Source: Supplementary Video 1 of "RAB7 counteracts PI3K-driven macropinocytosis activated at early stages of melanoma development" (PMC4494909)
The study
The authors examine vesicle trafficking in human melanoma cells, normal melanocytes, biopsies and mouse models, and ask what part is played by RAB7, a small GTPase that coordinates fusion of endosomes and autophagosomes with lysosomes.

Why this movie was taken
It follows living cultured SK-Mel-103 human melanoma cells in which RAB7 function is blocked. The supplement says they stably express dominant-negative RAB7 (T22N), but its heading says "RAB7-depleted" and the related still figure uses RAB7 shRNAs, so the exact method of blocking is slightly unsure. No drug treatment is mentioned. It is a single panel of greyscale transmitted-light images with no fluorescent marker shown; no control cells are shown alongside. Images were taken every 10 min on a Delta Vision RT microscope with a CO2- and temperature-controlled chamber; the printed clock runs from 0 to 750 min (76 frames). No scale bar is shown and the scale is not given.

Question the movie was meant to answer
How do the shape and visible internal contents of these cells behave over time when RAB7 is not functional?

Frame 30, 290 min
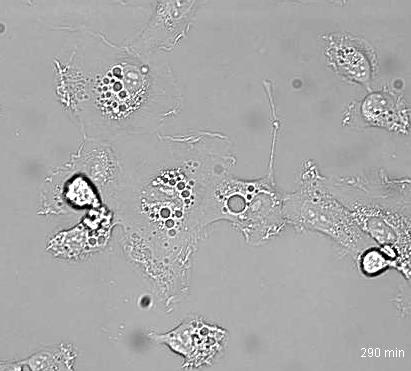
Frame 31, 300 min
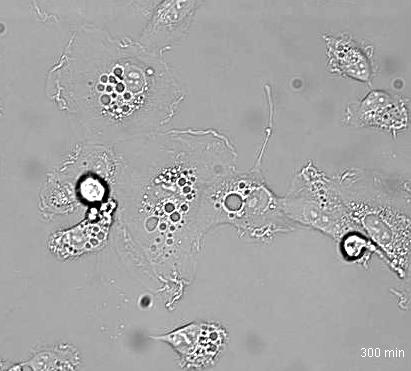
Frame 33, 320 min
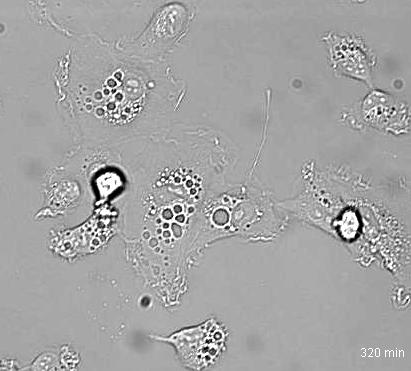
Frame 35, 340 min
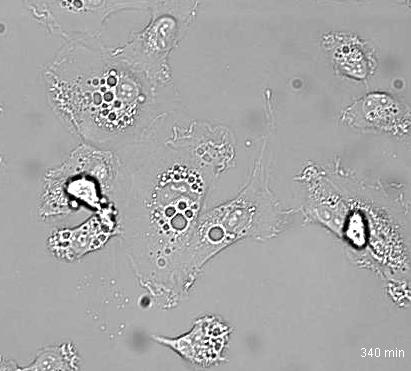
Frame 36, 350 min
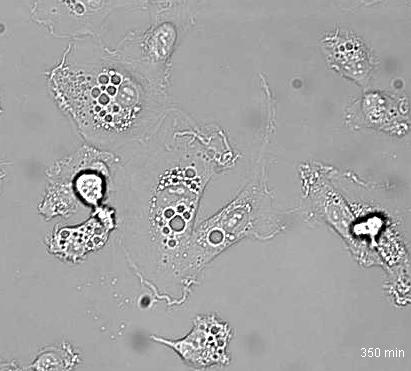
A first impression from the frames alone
A cell that looked detached and blebbing for nearly five hours re-adheres and stays flat to the end. The cell rounds by 230 min and blebs by about 250-270 min. It stays highly refractile until 500 min, is a flat polygon by 510 min and remains a thin spread cell at 750 min. No second daughter is seen. Such a long, reversible collapse could be mitotic arrest with slippage, sustained cortical contraction, or recovery from early death-like blebbing. Rounded, blebbing cells in endpoint images would probably be scored as dying, so this matters for reading toxicity in RAB7-blocked cells.

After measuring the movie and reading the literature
A rounded melanoma cell moves, then flattens again
One melanoma cell that looked as if it was dying, round and covered in bulges, shifted about with a tail behind it for four and a half hours and then flattened again without visibly dividing or breaking up, whereas a second cell that looked alike fell apart.

What cannot be tested comes first. The movie has no DNA label, death marker, contractility inhibitor or control cells, so neither the cause of this event nor a link to RAB7 can be established.

What is seen is sound. One cell sits flat until 220 min, is a bright sphere by 230 min, and is followed in 28 of 28 frames to 500 min. At 510 min a taut four-sided cell sits in the same place, still carrying the same beaded tail. By 520 min it is thin, and a granular cell persists to the end. The rounded phase lasts about 270 min. Drift is negligible.

The rounding is not a static collapse. Blebs first appear on several sides, gather at one pole by about 270 min, and become a tail behind a pear-shaped body. In 21 of 24 scorable steps the body moves away from the tail, and it reverses once. Progress came in bursts: 102 px in 30 min, then only 24 px net in 110 min while its tail lay on a neighbour, then 65 px, then 42 px back. A stuck tail would also give motion away from it, so self-propulsion is not shown.

I favour reversible interphase rounding of the amoeboid-like, contractile kind, at about 65%. Melanoma cells are known to switch into a rounded, blebbing state (PMC4651903), and interphase cells can round by actomyosin after partial loss of adhesion and respread (PMC10165398). Mitotic slippage keeps about 18%, because the nucleus cannot be read. Death-like blebbing with recovery keeps less.

The count limits the claim. Two cells with long, tailed rounding have a visible outcome: 1 of 2 re-spread, and the other, at the right edge, fragmented from about 470 min. So a rounded, blebbing look did not fix the outcome in these two cells, and no rate can be given. Two results cut against survival of the focal cell: granule movement did not separate it from the dead cell, and its texture fell late.

The paper uses the video for vacuoles only, and the figures opened, 1, 2, 4, S1 and S3, do not score rounded or re-spreading cells. Figure 1B is a rotated crop of this movie at 400-510 min, labelled RAB7 shRNA rather than T22N, so the perturbation itself is uncertain. Reversible rounding is already reported after RhoB loss (PMC3376739). What is left as new is one timed example in a RAB7-blocked culture, of modest interest.

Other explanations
1. Mitotic arrest with slippage, about 18%. For: abrupt rounding within 10 min, 270 min, one body in and one out. Against: tailed, reversing pear shape is unlike a mitotic sphere; no convincing plate (dark bars at 250 min may be vacuoles). The decisive test, DNA label, cannot be run. A probable ordinary division in the field (three-lobed body at 0 min, two flat cells by 30-50 min) gives two cells; its start is not seen.
2. Recovery from early death-like blebbing, about 8%. For: the other tailed rounded cell fragments about 400 min after rounding (1 of 2). Against: the focal cell's segmented body area stays near 1000-1400 px and it never fragments. No caspase data.
3. Lysis leaving a flat ghost, about 5%. For: granule test does not separate it from the dead cell, and texture falls late. Against: taut concave edges at 510 min, further spreading at 520.
4. Mistaken identity, about 2%. Against: body at (129,183) at 500 min is replaced in place by the polygon carrying the same beaded tail.
5. Taken in by, or hidden under, the central cell after 520 min, about 2%. A boundary stays visible.

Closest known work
NEAREST: PMC4651903 (opened in passages): rounded-amoeboid melanoma state with blebs, low adhesion, high contractility, and an inherent ability to switch modes. Same: cell type, shape. Differs: TGF-beta, population roundness, no RAB7 block. It cites Lorentzen 2011 on a uropod-like structure in amoeboid blebbing cells, which I did not open.
PMC3376739 (opened): RhoB-depleted PC3 cells frequently round up during migration, show little net movement while round, then protrude and move again. Same: reversible rounding in living cells, and like the parked phase here. Differs: gene, cell line.
PMC4328143 (opened): contractility-driven reversible switch to pear-shaped polarised cells. Differs: zebrafish progenitors, needs confinement or 3D to migrate.
PMC10165398 (opened): interphase rounding after partial de-adhesion; cells respread. Differs: enzyme-induced, without blebbing.
PMC3006339 (opened): slippage versus death in drug-arrested mitosis (rival).
PMC3118192, PMC4329815 (search abstracts only): methuosis, vacuolated cells dying by rupture.
LEFT AS NEW: only one dated single-cell round trip (270 min) in a RAB7-blocked melanoma culture. No paper on RAB7 block and reversible rounding was found, a limited search.

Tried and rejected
Threshold-and-fill segmentation lost the body in many frames; replaced by a ring filter checked frame by frame. Bright-granule tracking jumped to the neighbour and is discarded. Granule decorrelation failed as a life test, because the dead cell also decorrelates. Texture before arrival includes the passing body and is not used. 'Crawled eleven body diameters' was withdrawn: the path includes jitter and a 110 min parked phase. Nuclear counting failed. Bottom-left rounded cells are cut by the frame edge.

